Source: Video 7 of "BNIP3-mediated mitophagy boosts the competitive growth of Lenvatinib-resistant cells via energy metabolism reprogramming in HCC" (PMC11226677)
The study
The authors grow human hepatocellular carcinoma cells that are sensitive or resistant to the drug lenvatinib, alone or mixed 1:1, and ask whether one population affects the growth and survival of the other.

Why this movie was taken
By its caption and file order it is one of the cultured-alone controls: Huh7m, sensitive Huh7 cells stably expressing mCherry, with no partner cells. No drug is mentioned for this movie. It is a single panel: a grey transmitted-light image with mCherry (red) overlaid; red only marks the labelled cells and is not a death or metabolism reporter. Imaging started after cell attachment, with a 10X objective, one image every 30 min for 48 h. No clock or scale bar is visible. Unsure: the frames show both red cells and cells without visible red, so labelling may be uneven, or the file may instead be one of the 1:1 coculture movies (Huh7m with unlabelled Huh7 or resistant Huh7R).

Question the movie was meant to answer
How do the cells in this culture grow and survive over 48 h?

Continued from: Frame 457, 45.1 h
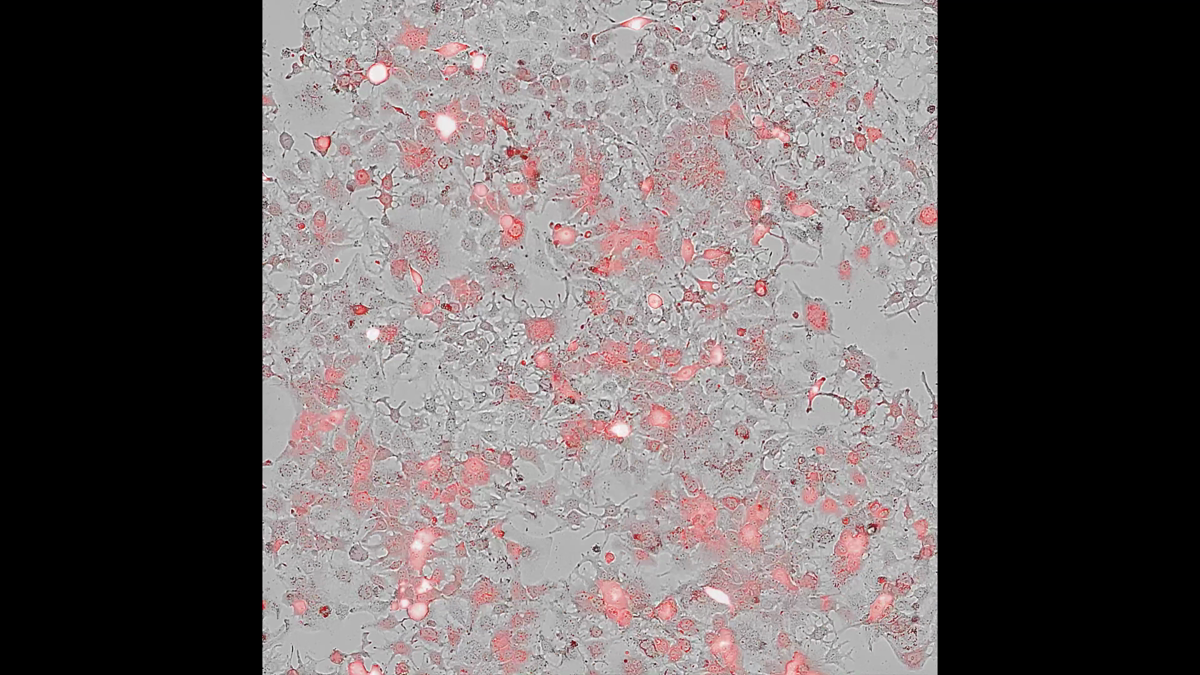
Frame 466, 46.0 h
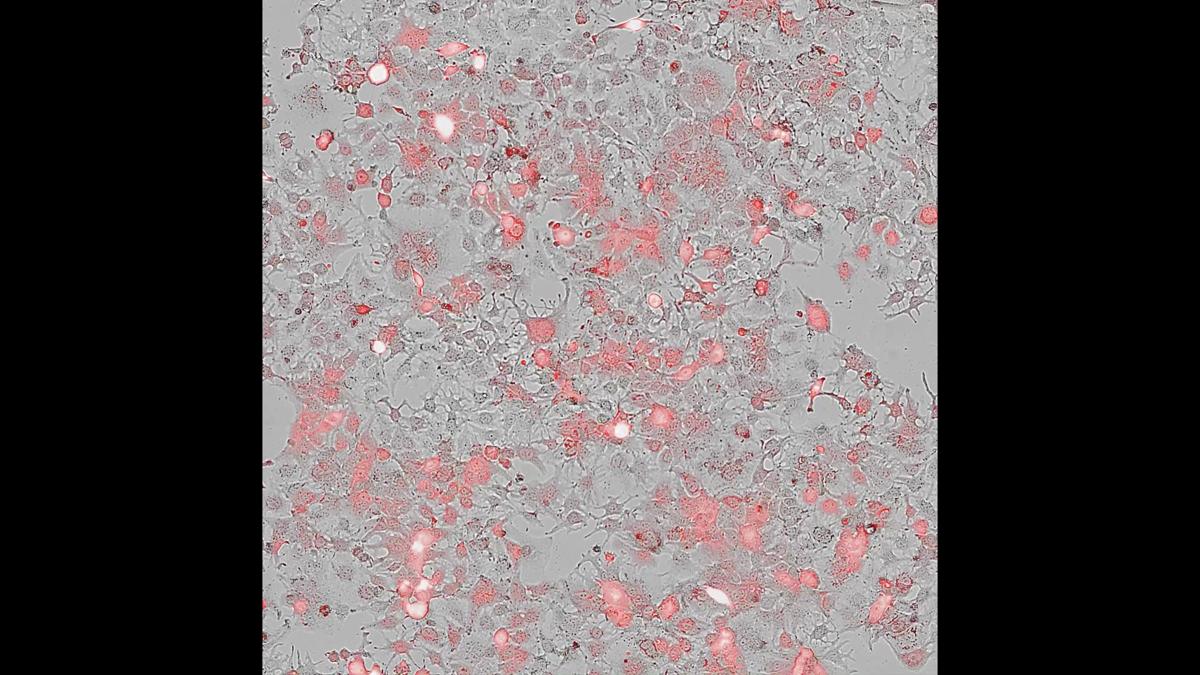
Huh7 cells are still entering and completing division near the end of the movie, with no clear burst of death. Almost all the change falls in one step between 45.5 and 45.7 h, so this is probably a single new acquisition and the order of events within it is hidden. Below the centre-left gap, one rounded mCherry cell becomes two touching round cells, fitting bipolar cytokinesis. A similar pair appears in the lower right, but its parent is unclear.

Other cells contract: the mottled spindle beside the right-hand clearing becomes shorter, smoother and brighter, and a bright sphere appears near the lower edge. Both probably reflect cortical actomyosin tension at mitotic entry. The upper-left sphere stays round, now over an hour.

The bright lower-left bodies gather into fewer, larger lobes, which favours lobes of a dividing cell or re-absorbed blebs over apoptotic fragmentation. The very bright cell below the central island stays compact, while the central-island daughters above it remain spread. One bright cell in the upper right turns pale and mottled, possibly dying. Island cover barely changes.

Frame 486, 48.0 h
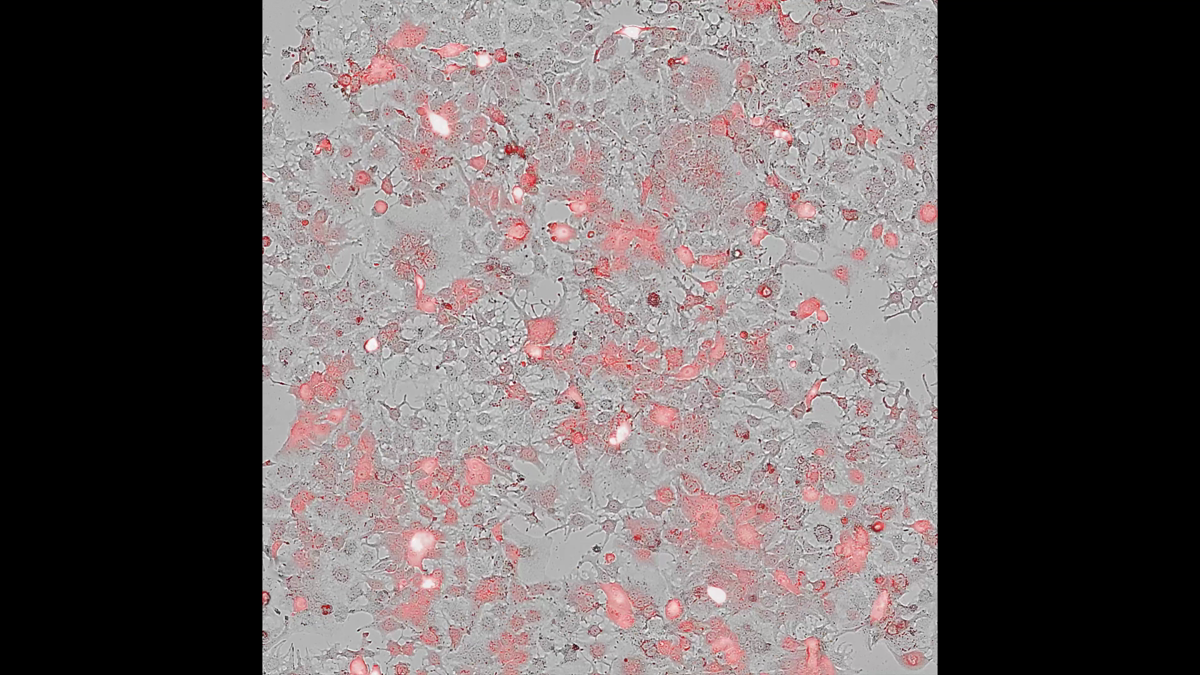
Huh7 cells end the movie with divisions and deaths side by side. By the left edge, an mCherry cell rounds by 46.7 h and gives way to two abutting cells by 48.0 h, fitting bipolar division. The contracted spindle by the right-hand clearing becomes lobed by 47.3 h, then two unequal parts, supporting mitosis. The upper-left sphere re-spreads into a broad, mottled sheet by 47.7 h, but I cannot count daughters. The lower-left lobes also flatten, further arguing against apoptosis there.

Death is clearest in the central island, where a taut, bright sphere condenses by 46.7 h and is dark and mottled from 47.3 h, probably apoptosis followed by loss of membrane integrity. Near the central gap, a thin-armed cell retracts into a small dark body by 47.3 h and is gone by 47.7 h, probably detached.

Over 48 h, cell cover has risen from about half of the field to about 95%, in small steps that continue to the end. With division visible throughout and death scattered, the culture as a whole has grown. Cell spreading and the likely unrecorded time near 22 h add to that rise, so it gives no division rate. No partner effect can be inferred without certain labelling.

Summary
Huh7 cells grow as an adherent epithelial sheet: they grip the dish, join into islands, round up to divide, then re-spread. The culture starts sparse, and its cells flatten by 1.5 h. Clear divisions appear from about 9.5 h and continue to 48 h, some taking about an hour from rounding to re-spreading. Between 21.5 and 22.0 h, starry, contracted cells flatten across the field in one recording step, which probably hides unrecorded time.

Cell cover stays near half of the field to 6.5 h, climbs to about 70% by 21.5 h, jumps to 80% at the step, then rises slowly to about 95%. Scattered islands thus become a nearly continuous layer with a few gaps, through division plus spreading. Death stays scattered, as in the upper-left remnants (present by 13.6 h), a probable apoptosis at 29.0 to 29.5 h and a darkened central cell at 47.3 h. Giant, probably polyploid cells round up repeatedly, often with irregular or failed division.

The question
The movie answers partly. The culture as a whole grows and mostly survives: cover rises in both halves of the movie, while divisions (9.5 to 10.6 h, 14.5 to 17.6 h, 40.9 to 41.4 h) appear to outnumber visible deaths. No widespread death occurs. The study's movie of unlabelled Huh7 alone follows a similar course, from about 42 to 91% cover, so nothing marks this culture as unusual. Division rates remain unknown without counts, because spreading also adds cover, floating dead cells leave view and time is probably missing near 22 h. The movie cannot prove that all cells are Huh7m. At the start mCherry marks about 39% of the cell-covered area here, against 22% in the study's 1:1 Huh7 and Huh7m mix, as expected if this is Huh7m alone with patchy expression; display scaling may differ between movies, and the difference is gone after 22 h. Any partner effect needs the matching movies.

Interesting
1. mCherry-positive area holds a steady 37 to 39% of cell cover to 21.5 h, falls to 25% in the single step at 22.0 h, then climbs to about 31% by 48 h. An unlabelled population outgrowing Huh7m, or progressive silencing or bleaching, should instead lower it gradually; thinner cells plus changed imaging at the break fit better. Confidence is moderate that no gradual loss occurs, low for the cause. Raw mCherry intensity per cell and a second label on any partner would test it.

2. Giant cells follow different mitotic routes: multilobed exit (10.6, 36.2 h), or more than five hours round, then re-attachment undivided (22.0 to 27.9 h). Multipolar spindles, furrow regression and mitotic slippage could maintain polyploidy. Confidence is moderate for irregular division, low for mechanism. H2B, tubulin and membrane reporters would show it.

3. Contracted cells flatten together at 22.0 h, and the study's Huh7-alone, Huh7R-alone and coculture movies show an abrupt step at the same moment. The trigger is therefore probably shared handling or an interruption acting on actomyosin tension, not a signal from these cells. Confidence is high for the step and its sharing, low for the exact cause. Logged temperature, CO2, medium changes and acquisition times, and ROCK or myosin inhibition, would test it.

